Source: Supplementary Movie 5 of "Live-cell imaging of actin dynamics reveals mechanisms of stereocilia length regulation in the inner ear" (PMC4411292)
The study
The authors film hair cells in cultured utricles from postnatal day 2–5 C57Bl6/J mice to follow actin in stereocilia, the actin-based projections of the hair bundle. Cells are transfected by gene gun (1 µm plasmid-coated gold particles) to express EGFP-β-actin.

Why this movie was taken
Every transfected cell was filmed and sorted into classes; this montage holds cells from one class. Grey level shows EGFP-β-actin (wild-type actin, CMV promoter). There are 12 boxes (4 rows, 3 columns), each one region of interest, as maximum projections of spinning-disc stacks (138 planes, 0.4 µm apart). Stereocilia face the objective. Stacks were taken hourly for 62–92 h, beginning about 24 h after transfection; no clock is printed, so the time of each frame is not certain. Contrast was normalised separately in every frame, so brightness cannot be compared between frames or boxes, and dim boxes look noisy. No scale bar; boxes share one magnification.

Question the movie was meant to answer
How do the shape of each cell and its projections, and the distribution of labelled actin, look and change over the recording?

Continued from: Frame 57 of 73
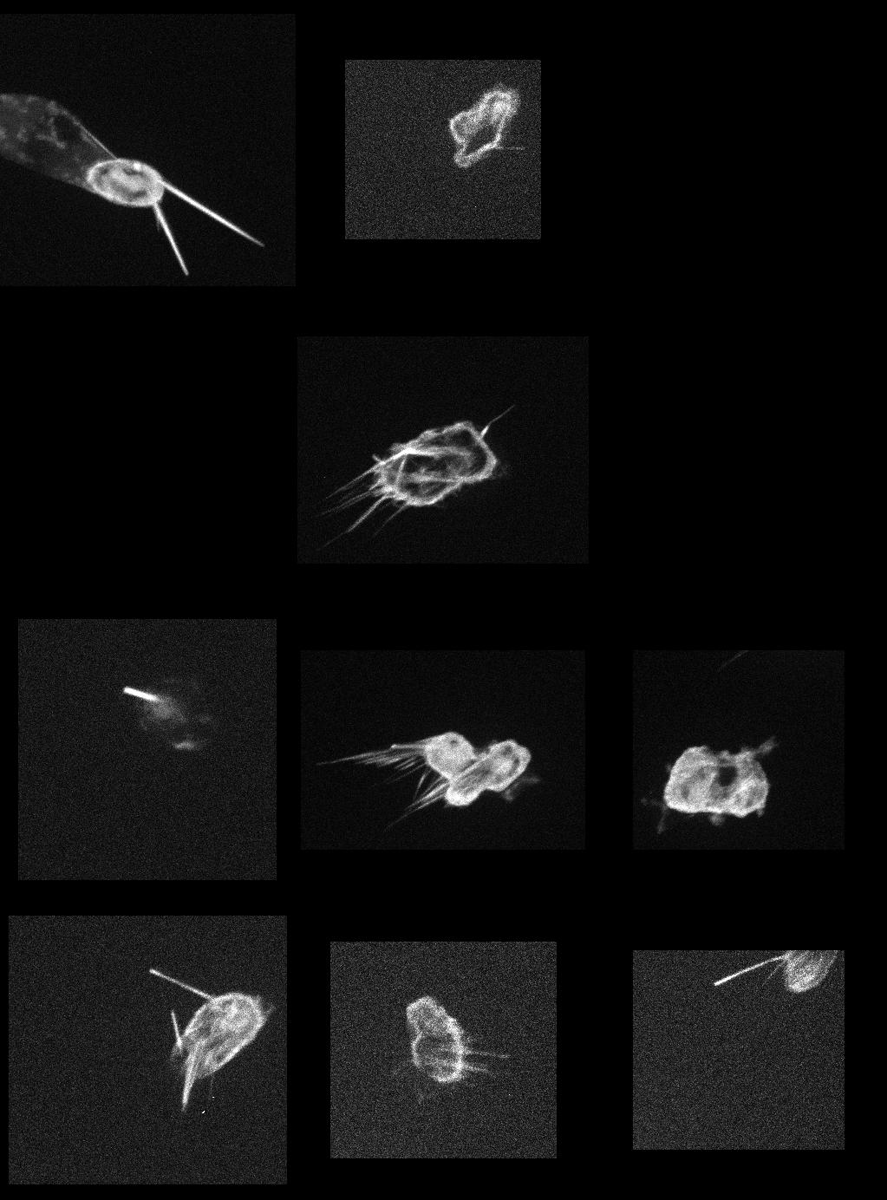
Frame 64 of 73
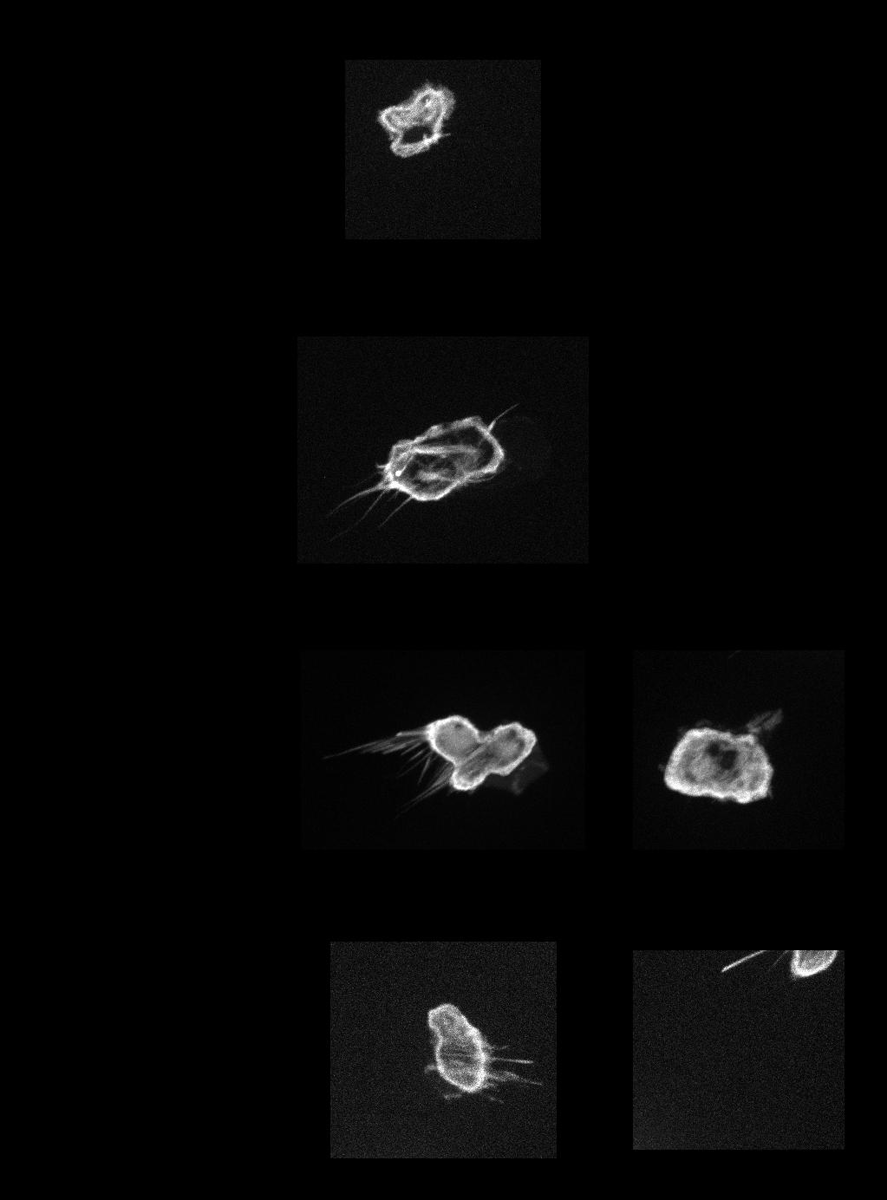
Hair-cell projections keep hinging, and the top-left cell's pair now converge. The longest swings sharply toward its neighbour within about one interval, then the two overlap as a single tapering spike and stay that way. The cores remain stiff; whether they have adhered is unclear, because the soma turns at the same time and they may only be aligned in projection. The third-row left rod also rotates past horizontal, while the bottom-left segment closes against the apical margin, as a tethered projection would.

The rod-and-knob cell withdraws its short lower processes and ends with a smoother, continuous cortex around a larger actin-poor hole, its rod still missing. The second-row middle cell's fan thins to a few curved strands, through loss, merging or folding inward, while its actin-poor areas enlarge. A faint rounded body emerges beside its apex, probably the soma exposed as the cell tilts or bulges. The third-row middle cell spreads a faint, thin sheet from its far margin, perhaps a lamella.

The left-column boxes finally lose even their background noise, so those recordings probably ended; this is no evidence of death. The same caution applies to other wholly blank boxes.

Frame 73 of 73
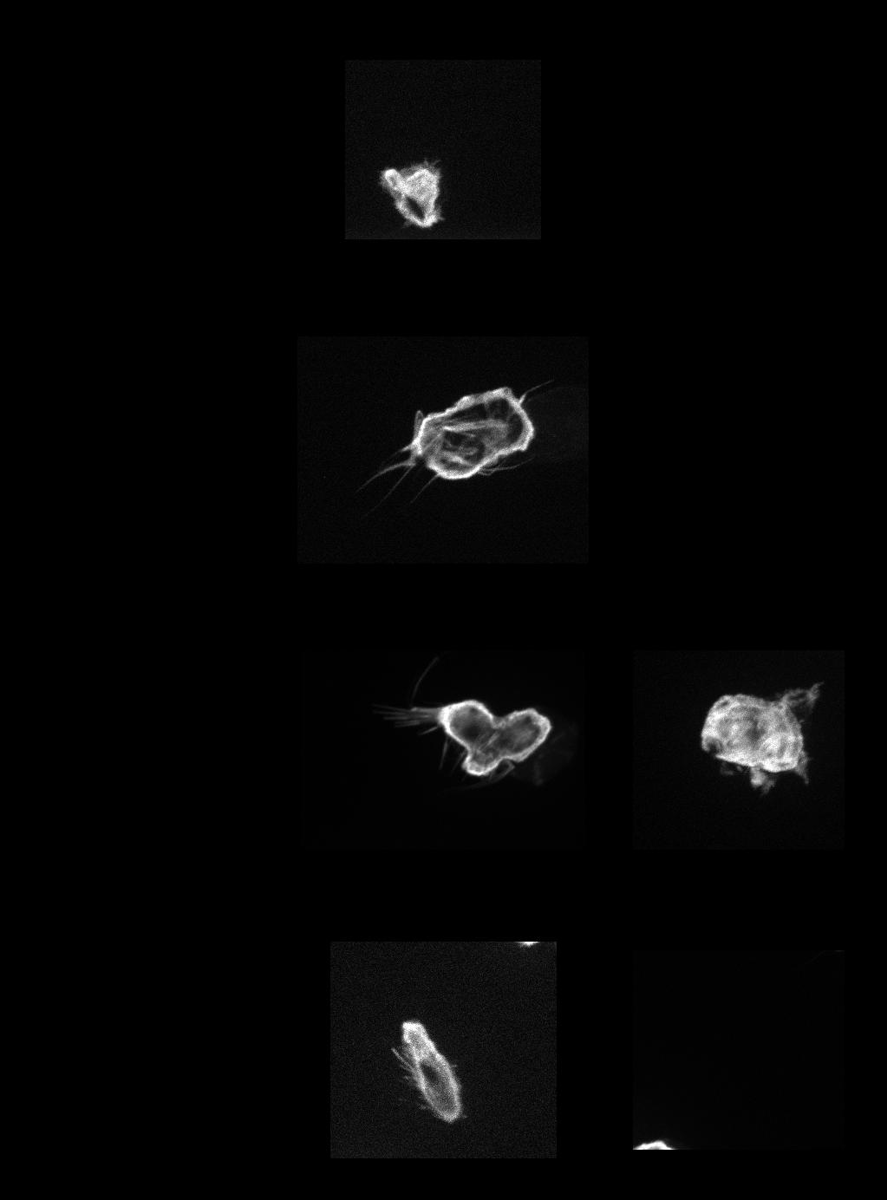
Hair-cell projections are still pivoting late in the recording, and no cell visible here shows a recognisable staircase. The bottom-middle cell's strands point out from one flank until the last two intervals, then disappear there while short, oblique strands appear on the opposite flank. They have probably swung across the apex, but the outline also narrows and lengthens, so rolling or tilting of the cell could contribute.

The third-row middle cell's main fan draws together as its lower fan shortens and thins. One long projection kinks near the end, then becomes a curved strand splayed away from the rest, suggesting a weakened or flexible core. Its faint marginal sheet stays spread.

The third-row right-hand cell's smooth border was temporary: ragged, sheet-like processes spread from its margin and its central dark area largely fills with actin texture. This favours renewed cortical remodelling over stabilisation, although blebbing in a failing cell is possible. The top-middle cell compacts. The second-row middle cell keeps its cortex and main strands while its faint soma extends further past the apex, so it may be tipping over or being pushed out, but it has not disintegrated. The bottom-right cell leaves its field, so its fate is unknown.

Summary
Utricular hair cells sense motion with bundled stereocilia, whose parallel actin cores are held together by links and anchored by rootlets. EGFP-β-actin shows where actin has been taken up. If frames are consecutive hourly stacks, frame n is about n−1 h into filming.

From frame 1, several bundles were fanned or reduced to separate projections. The second-row left cell lost its projections between frames 8 and 9 while its actin ring stayed bright for about two more frames, leaving a rounded, labelled body and blebs, probably through death; a small second-row neighbour blebbed and vanished at frames 6–7. The second-row right and top-right cells vanished together (frames 30–34), with fate unresolved: two other cells disappeared in a similar way at frames 40–42 and returned intact at 56. Elsewhere, straight projections pivoted independently while staying stiff (top-left, frames 21–63), though cell tilt contributed. The third-row right cell moved and then lost a dense actin body (frames 10–34), lost its rod (40–53), and ended with ragged margins. No cell visible at frame 73 had a recognisable staircase.

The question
The movie answers the question partly. Cell shapes ranged from small rounded apices to broad lobed outlines. Projections fanned, hinged, kinked, shortened or disappeared, and cortices variously persisted, distorted or collapsed (frames 1, 10, 21, 46, 73). Label ran along most visible projections and around the apical margin. Some tips were brighter (frames 7, 57), but no consistent tip-restricted pattern appeared, whereas many of the study's steady-state cells keep bright tips. Those cells also fan and show their somas, so neither feature alone marks damage. Several broad apices developed parallel strands and actin-poor areas (frames 28–73). Separate contrast scaling, shared dimming at frames 10 and 56, tilt, drift and cropping limit measures of turnover, length and loss. Without matched controls, the movie cannot show whether culture, gene-gun damage, expression or prior injury caused these defects.

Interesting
1. Stiff projections swing separately (top-left, frames 21–63; third-row right, by roughly 30° at constant length, frames 28–32). Stereocilia normally pivot at a tapered base held by a rootlet (PMC6981779), so links or basal anchorage may fail before actin cores do. Moderately sure, because cells also tilt. Test: track bases in 3D, stain links and the rootlet protein TRIOBP, and cut links with a calcium chelator.

2. The third-row right cell's rod held its length for about twelve frames, then shortened from frame 41 and was gone by 53, dimming relative to the cell as it shrank. Tilt should have brightened it, so a mature-looking core may be resorbed, although shedding or slipping out of depth could contribute. Moderate confidence. Test: add a membrane marker, image faster, and photoconvert labelled actin to follow it.

3. Parallel strands cross the broad apices of the third-row right and bottom-right cells (frames 36–46). They could be stress-fibre-like bundles in flattening cells, or folded projections; some broad cells might even be supporting cells. Low confidence. Test: stain myosin VIIa for hair cells, SOX2 (adding a hair-cell subtype marker) and non-muscle myosin II, then apply blebbistatin.

